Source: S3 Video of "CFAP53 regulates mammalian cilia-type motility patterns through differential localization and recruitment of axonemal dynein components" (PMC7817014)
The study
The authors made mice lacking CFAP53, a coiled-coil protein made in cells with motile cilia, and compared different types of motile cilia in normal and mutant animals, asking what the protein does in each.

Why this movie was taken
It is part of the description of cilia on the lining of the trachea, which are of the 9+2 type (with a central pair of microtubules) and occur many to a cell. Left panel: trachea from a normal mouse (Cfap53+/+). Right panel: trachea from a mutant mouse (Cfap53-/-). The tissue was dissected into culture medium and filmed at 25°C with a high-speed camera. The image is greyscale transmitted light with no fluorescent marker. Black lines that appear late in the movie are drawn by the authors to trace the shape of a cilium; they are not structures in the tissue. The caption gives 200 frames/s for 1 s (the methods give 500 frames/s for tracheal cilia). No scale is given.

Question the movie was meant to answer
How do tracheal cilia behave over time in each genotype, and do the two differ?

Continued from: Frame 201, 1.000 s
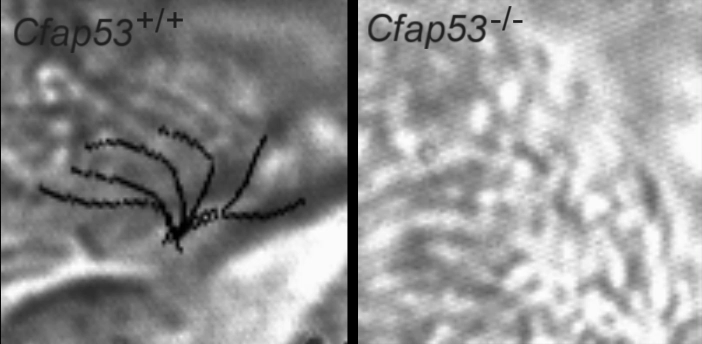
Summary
Multiciliated cells move fluid when axonemal dyneins slide doublets and sliding becomes bending. Both tracheas carry dense, moving cilia for the whole second (times at 200 frames/s), and both repeat their patterns regularly: about every 260 ms in the mutant, and every 255-270 ms by the notch to about 310 ms at the outer margin in the normal tissue. The traced normal cilium sweeps about 125° from 0.770 to 0.845 s, fastest just before 0.815 s. It then recovers as a bend runs from base to tip, lying along the tissue edge again by 0.965 s; this fits dyneins switching progressively along the shaft.

Mutant cilia bend and re-extend too, with much of the field going quiet once per beat (near 0.085, 0.345, 0.600 and 0.860 s), so held groups were pausing rather than paralysed. The traced mutant cilium swings only about 40° from 0.720 to 0.790 s, gains no new shape until 0.890 s, and creeps back by 0.980 s. Dyneins therefore still work without CFAP53, probably with reduced drive.

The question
Largely yes for these two fields. Both genotypes beat throughout, at similar frequency: about 3.8 Hz at 200 frames/s, or 9.5-10 Hz at 500. The second is nearer the 14 Hz reported for mouse airway at about 24°C (PMC9178357), but does not settle the frame rate. What differs is the stroke: over the whole traced beat the normal cilium ranges over about 140°, the mutant over about 50°, all on one side of its base. A narrower swing in the same time means slower movement, and the mutant field's pattern does change more slowly from frame to frame, though contrast and focus differ. With one traced cilium per genotype, a mutant base that may be partly hidden, and uncertain viewing angle, typical amplitude and the molecular cause are not established.

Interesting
1. Amplitude falls to about a third while beat frequency is kept. In respiratory doublets CFAP53 lies inside the microtubule and connects, through Pierce1 and Pierce2, to the outer-arm docking complex; mouse tracheal cilia lacking either Pierce protein lose dyneins from some axonemes and more often show low amplitude and stiff beating, with frequency modestly reduced or unaffected (PMC8595878). Partial outer-arm loss could therefore explain this movie. Moderate confidence in the pattern, low in the cause. Trace many side-view cilia and examine both arm types by electron tomography and dynein staining.

2. The traced mutant cilium never crosses to the other side of its base. One direction of dynein drive may be weaker, or the resting curvature shifted; tilt could mimic this. Low confidence. Compare mean curvature in beating and ATP-depleted cilia, viewed from several angles.

3. Mutant groups share one rhythm but move in turn: the fan is busiest about 40-70 ms after the low bundle behind it. Fluid coupling probably survives with a smaller stroke. Moderate confidence in the timing, low in the cause. Map phase across larger fields blind to genotype, vary viscosity, and track beads to see whether flow falls even though frequency does not.

